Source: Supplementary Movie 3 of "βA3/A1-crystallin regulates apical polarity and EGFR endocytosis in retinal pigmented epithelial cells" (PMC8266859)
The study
The authors compare RPE from mice lacking Cryba1, the gene for βA3/A1-crystallin, only in the RPE with RPE from floxed controls, and examine cell polarity, the apical actin network, and EGF receptor signalling and uptake. RPE is cultured as flatmounts still attached to choroid and sclera.

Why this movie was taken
It is the control recording (Cryba1 fl/fl, 2 months old) of the layer just beneath the apical surface. Flatmounts were infected with adenoviruses carrying FAP-tagged clathrin light chain A (far-red once MG-ester dye is added) and LifeAct-TagGFP2 (F-actin), serum-starved, then given 50 ng/mL EGF. Single greyscale panel; white puncta are clathrin-coated vesicles. Live HiLo (inclined-sheet) microscopy, 640 nm laser, imaging roughly the lowest 0.5 µm of the cell, 37 °C. Stated timing is one image every 10 ms for 12 s, played in real time, but the methods give a 100 ms exposure, so the frame interval is uncertain. No printed clock. Scale bar 10 µm.

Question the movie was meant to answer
How do clathrin-coated vesicles beneath the apical surface of control RPE behave after EGF, in position, number and size?

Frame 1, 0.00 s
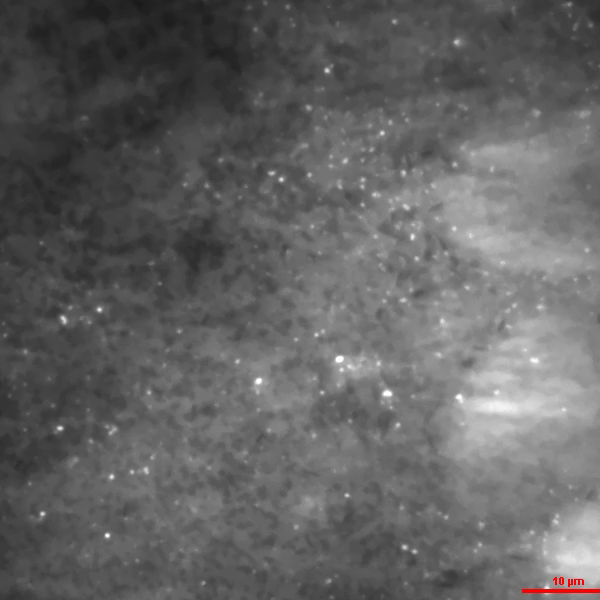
The retinal pigmented epithelium is a polarized monolayer whose apical face normally meets the photoreceptors. Here it is a control flatmount, still on choroid and sclera, with βA3/A1-crystallin intact. In other cells, EGF binding activates its receptor, and adaptors recruit it into clathrin-coated pits. Dynamin cuts the pits free, often with help from actin where membrane tension is high, and Hsc70 with auxilin then strips the coat within seconds, returning clathrin to the cytosol. The movie asks how these carriers behave beneath the apical actin network after EGF.

The cells already hold many clathrin assemblies: tagged light chain forms scattered small puncta, densest in a patch above the centre of the field, plus a few much brighter bodies. Since single coats are smaller than the resolution limit, the small puncta are probably individual pits or vesicles, and the bright bodies clusters, flat plaques or clathrin on endosomes. The haze is probably unassembled clathrin plus out-of-focus light, strongest where tissue height or expression differs. The small dark gaps may be melanosomes or other organelles that exclude clathrin. One still cannot separate surface pits from freed vesicles, and without a pre-EGF frame this distribution cannot be credited to EGF.

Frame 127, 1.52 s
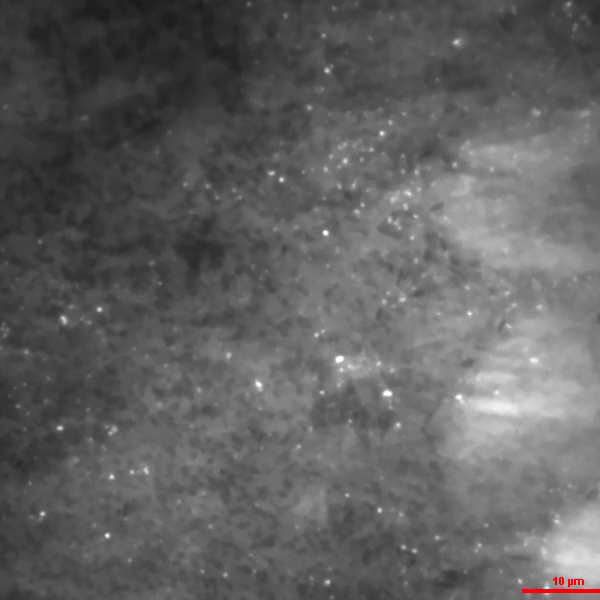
The RPE cells hold two clathrin populations that behave differently. One stays put: the brightest body with its cluster of smaller puncta, its bright neighbour, and many puncta at the tissue's edges keep their places, so the tissue is not drifting. These are probably anchored pits, plaques or clathrin on tethered endosomes. The other reshuffles. Beside one large body, a small punctum already present at 0.05 s flares to similar brightness around 0.2 s, dims, hovers about 1.2 µm away, then closes in at 0.6 to 0.7 s and can no longer be told apart from the body, which ends up elongated. That looks like a carrier meeting a tethered endosome or plaque, though overlap in depth would look the same as docking or fusion.

In the dense patch puncta fade and new ones show up, and below it one brightens from faint to bright within about 0.1 s near 1.3 s. In other cells a coat takes roughly a minute to assemble [PMC2731173], so even with 100 ms exposures this is a carrier entering the thin imaged layer rather than a pit being built. Number and size show no clear trend, so an EGF effect remains unproven.

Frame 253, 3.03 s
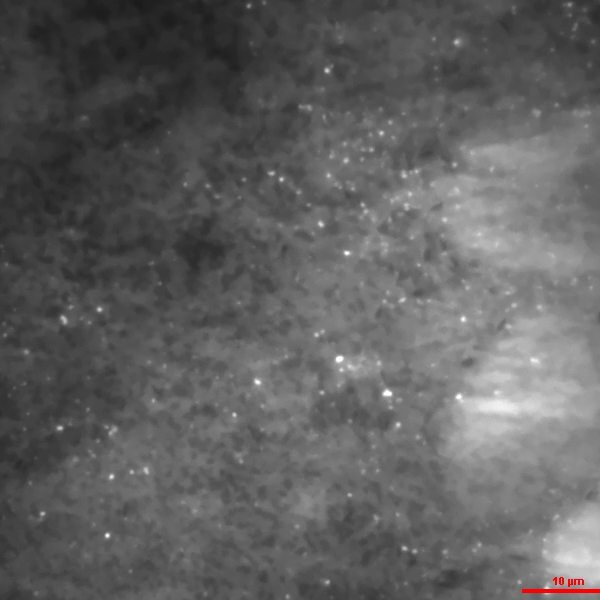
The control RPE keeps its anchored clathrin population while the mobile one keeps turning over. The brightest body, its neighbour and several isolated puncta hold position again. The elongated large body only rocks by a fraction of a micron and turns its long axis, as expected of clathrin on a tethered endosome or plaque, without clear evidence of splitting.

The bright punctum below the dense patch does not leave. It dims and recovers several times and wanders within about a micron, as if loosely tethered while bobbing in depth. A second punctum enters about 4 µm from it at 2.4 s and wanders just over a micron up to 3.0 s. Both are visible together from then on, so neither is the other after a fast hop. Their steps show no lasting direction, more like corralled random motion, perhaps within gaps of the actin network, than a motor run.

Within and below the dense patch, other puncta flash up briefly, more like carriers crossing the layer than coats being built. Overall number and size show no clear trend, so gains and losses seem roughly balanced.

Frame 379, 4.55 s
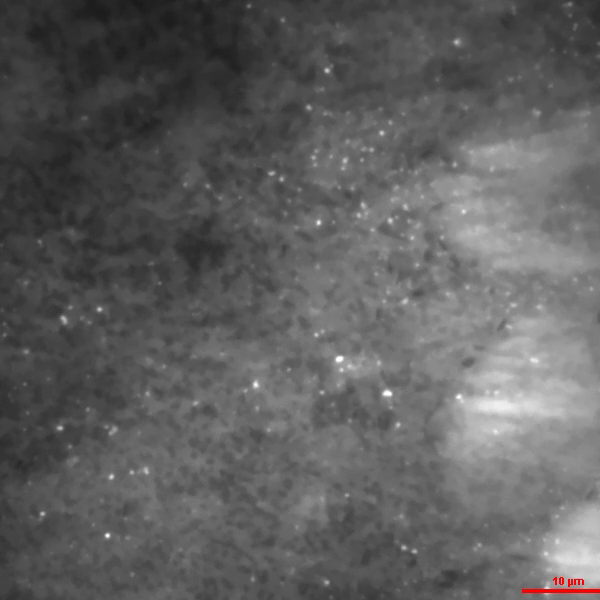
The control RPE keeps losing and replacing mobile clathrin carriers while its anchored assemblies stay put. The two puncta seen earlier below the dense patch now have different fates. One stays bright to about 3.5 s and is gone within less than 0.1 s; the other wanders only a few tenths of a micron and varies in brightness, as if tethered while shifting in depth. In other cells uncoating takes 6 to 10 s [PMC2731173], so on either reading of the frame interval this loss is better explained by departure from the thin layer than by coat removal. A third bright punctum turns up at the patch's lower edge around 3.4 s, holds for nearly a second, then dims, more like a carrier pausing in the layer than a coat growing.

Along the upper edge of the bright haze, a punctum shifts about 1.5 µm near 4.3 s, then hovers for about 0.2 s before dimming. The stated timing implies roughly 10 µm/s, whereas 100 ms frames give about 1 µm/s, in the range of motors. New puncta at the patch's margin offset losses elsewhere, without clear net change in number or size.

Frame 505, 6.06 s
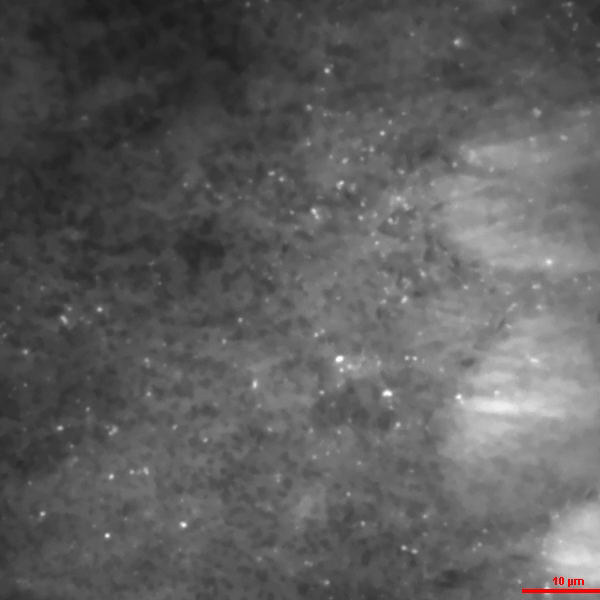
The control RPE sends a carrier on a clear run through the imaged layer while the anchored assemblies hold. Over the upper bright-haze region one punctum brightens at 4.7 s, then travels nearly 3 µm along a fairly straight path by 5.1 s, visible at every intermediate position, before dimming. The stated timing implies about 8 µm/s; 100 ms frames would give about 1 µm/s, a normal motor speed. The apical RPE is rich in actin and largely lacks microtubules [PMC8930850], so a myosin is the likelier motor if this is transport. Farther toward the tissue's edge, an equally bright punctum only jitters, then drops out after 5.1 s, too abruptly for uncoating.

At the dense patch's lower edge, a punctum holds its site while a mobile carrier brightens against it at 5.1 s, separates by 5.5 s, moves about a micron away and is lost by 6.0 s. They met without lasting fusion. Below the large body a carrier appears at 5.4 s, becomes one of the brightest in the field and wanders within a micron to 6.0 s. Nearer the lower edge another arrives at about 4.9 s and stays. Number and size show no clear trend.

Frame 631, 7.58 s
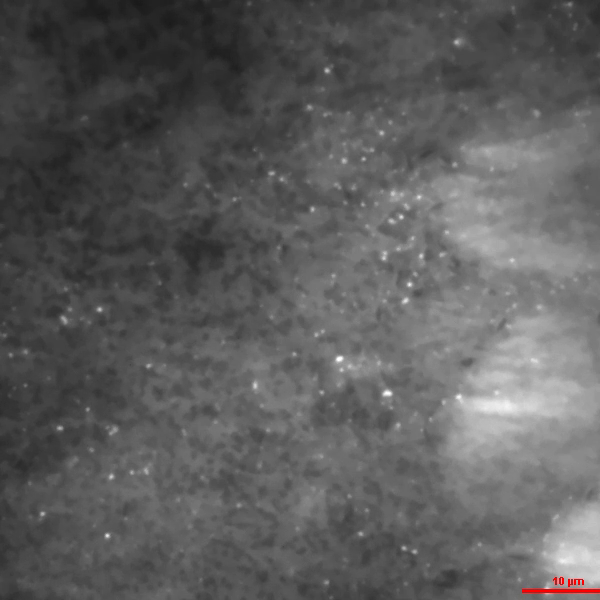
The control RPE's busiest clathrin traffic now shifts within the dense patch, while the anchored bodies below it hold their places. A bright spot in the patch's upper part is conspicuous around 6.3 to 6.7 s, then dims. From about 6.6 s several puncta light up as much as 8 µm lower; one becomes bright and elongated at 7.3 to 7.5 s, then is lost from its site by 7.6 s. A neighbour shifts by only about half a micron, and another stays throughout. This looks like carriers arriving at and leaving a shared region, perhaps sorting endosomes or an actin-poor pocket, but a local tilt of the membrane through the thin layer could also brighten several together.

Near the tissue's lower edge, a bright punctum fades to a trace by 6.2 s, flares at the same site from 6.7 to 6.9 s, sinks to near nothing by 7.0 s, flashes again at 7.4 s and is faint at the end. Such repeated loss and recovery fits one tethered carrier bobbing in depth far better than uncoating and reassembly, although different carriers could be using one site. Across the field, number and size still show no clear trend.

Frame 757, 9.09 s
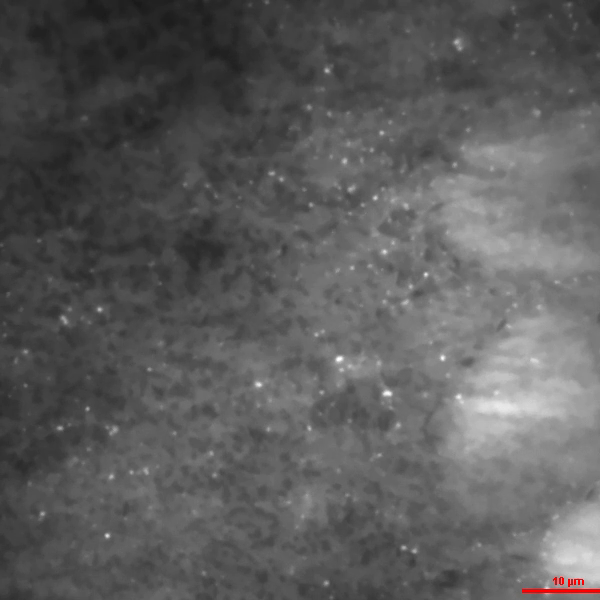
In the control RPE the middle of the dense clathrin patch briefly holds fewer carriers, while others appear beside it. The pair prominent there at 7.6 s does not fade at once. One member holds its site and dims only after about 8.2 s. The other flickers, flares at 8.2 s, wanders about a micron and is lost by 8.7 s. A bright punctum at the patch's upper margin appears at 8.2 s and dims in place, and one lower down holds its site for about a second. The mid-patch count falls by about a quarter between 8.2 and 9.1 s, no lower than at quiet moments before, so this is ordinary fluctuation, most simply carriers leaving the thin layer faster than others enter.

Between the brightest body and the haze, two puncta about 2 µm apart are visible at 8.5 to 8.6 s. One is soon gone; the other stays to 9.1 s, shifting within about a micron, as if a passing carrier had docked on actin or an endosome, or simply paused in focus. The large body on the opposite side of the brightest one also shifts half a micron and rounds up, consistent with tethering.

The anchored assemblies remain, and number and size across the field still show no clear trend.

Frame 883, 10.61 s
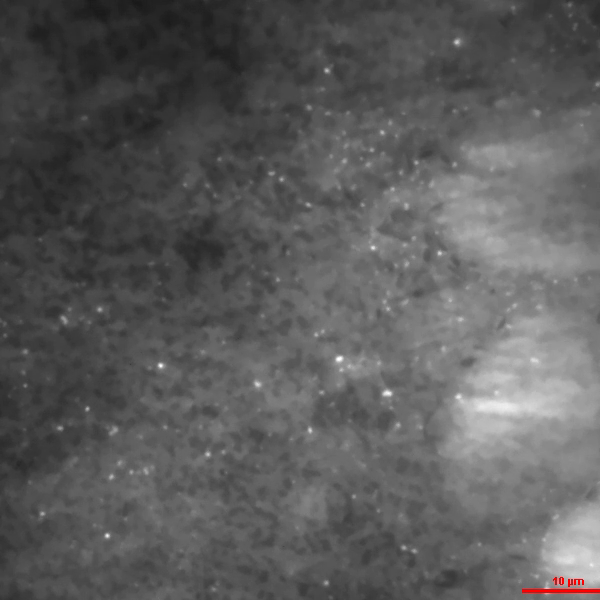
The control RPE keeps swapping carriers at the side of its dense clathrin patch while the anchored bodies hold. A punctum there flares at 9.3 s, then wanders about 1.5 µm as it dims and is nearly gone by 9.9 s. Another shows from 9.5 s about 3 µm from the first site, stays put to 10.6 s and flickers throughout. Rapid flares followed by wandering fit carriers moving freely in and out of the layer; flicker at a fixed site fits a tethered one.

The punctum that seemed to dock between the brightest body and the haze dims and recovers near its site, flares at 10.3 to 10.4 s, then is lost by 10.6 s. That supports a loose tether that lets the carrier bob through the thin layer, followed by release; the loss is too quick for coat removal.

Two longer visits stand out. Below the large body, a bright carrier appears at about 9.5 s and wanders within a micron to 10.6 s. Farther toward the opposite side of the tissue, another appears by 10.1 s beside a dimmer punctum and stays put, as if paused there. These gains and losses still leave no clear trend in number or size, so an EGF effect remains unproven.

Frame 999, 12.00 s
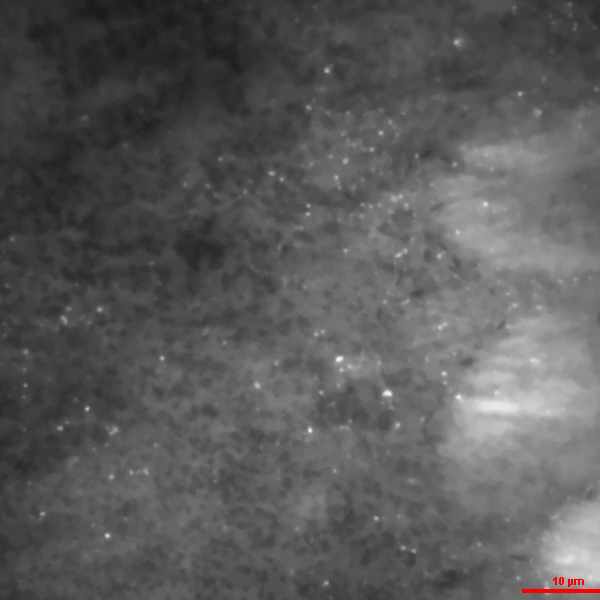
The control RPE ends the recording as it began, with anchored clathrin bodies holding while mobile carriers come and go. Between the brightest body and the lower haze, a punctum appears at 10.8 s at almost the site where the docked one was lost 0.2 s before, brightens, stays until 11.4 s and is lost by 11.5 s. Either one tethered carrier dipped out of the layer and returned, or the site captures carriers repeatedly. Two puncta lie about 3 µm away at 12.0 s, but nothing links them to it. At the dense patch's lower edge, a bright spot at 11.5 s dims, then an elongated pair shows close by, probably overlapping carriers.

The carrier that paused on the opposite side holds to about 11.1 s, then fades and is gone by 11.6 s; a punctum about 1 µm away from 11.7 s suggests a shift through depth, though it could be another carrier. In contrast, one fixed punctum toward the tissue's edge is still brightening, having risen smoothly since 0 s to over three times its first contrast, as a growing coat would.

Overall, positions change while number shows no clear trend once general dimming, probably bleaching, is allowed for. Without a pre-EGF baseline, EGF cannot be credited.

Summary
In the RPE, clathrin coats gather receptors into pits, bud inward and are stripped for reuse; clathrin also acts on endosomes. At 0 s, these control cells already hold scattered puncta, a dense patch and a few brighter bodies.

Two populations persist. Anchored assemblies, notably the brightest body and its neighbour, keep their sites from 0 to 12 s, so the tissue is not drifting. They are probably plaques, clusters or clathrin on tethered endosomes. Other carriers turn over: a bright punctum below the dense patch appears at 1.3 s and wanders within about a micron past 4.5 s; one carrier runs nearly 3 µm over the haze from 4.7 to 5.1 s; puncta in the patch come and go in bursts, with a dip from 8.2 to 9.1 s that refills. Most mobile puncta move like loosely confined random walkers rather than on steady motor runs. They brighten and vanish within about 0.1 s, faster than coat assembly or the 6 to 10 s uncoating known in other cells [PMC2731173], so most gains and losses are probably movement through the thin layer. No fission, fusion or receptor uptake is shown.

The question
The movie answers partly. In position, over half of the brightest puncta at 0 s, but only about a fifth of all detectable ones, can be followed at fixed sites to the end; the rest appear, vanish or shift, as the 0, 3.03, 6.06, 9.09 and 12.00 s frames show. In number, raw counts fall by about a third as anchored puncta dim by a typical 28%, probably bleaching; with that allowed for, counts stay within roughly 10%. In size, single vesicles lie below the resolution limit, so brightness or elongation cannot be read as growth or fusion. No steady coalescence into larger bodies is seen. Because there is no pre-EGF frame, receptor signal or mutant here, the movie describes behaviour after EGF but cannot credit EGF. The uncertain frame interval leaves speeds and lifetimes open.

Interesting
1. A large body beside the brightest one meets a small carrier at 0.6 to 0.7 s, then rocks, elongates and rounds up in place. It dims by about a third, but the brightest body also loses about a quarter, partly hidden because its centre is saturated, so most of this is probably bleaching. Only its further dip near 6 to 7 s and partial recovery suggest movement in depth. Confidence is moderate. Fast z-stacks with endosome and AP-2 markers would test this.

2. One fixed punctum toward the tissue's edge brightens smoothly from 0 to 12 s while most anchored puncta dim. It could be a growing pit, especially if frames were 100 ms apart, or a structure slowly rising into focus. A second, below the brightest body, flickers in and out near 6 s, then stays bright from about 8.5 s, more like a carrier docking. Confidence is moderate for the rise, low for cause. Tracking with AP-2 and dynamin, using verified timestamps, would separate these.

3. The dense patch repeatedly exchanges puncta while its total stays steady. It may be an uptake or sorting zone, perhaps where apical actin is sparse, or just where the imaged layer meets the membrane. Confidence is low. Simultaneous LifeAct, membrane and labelled-EGF imaging, before and after EGF, would test it.

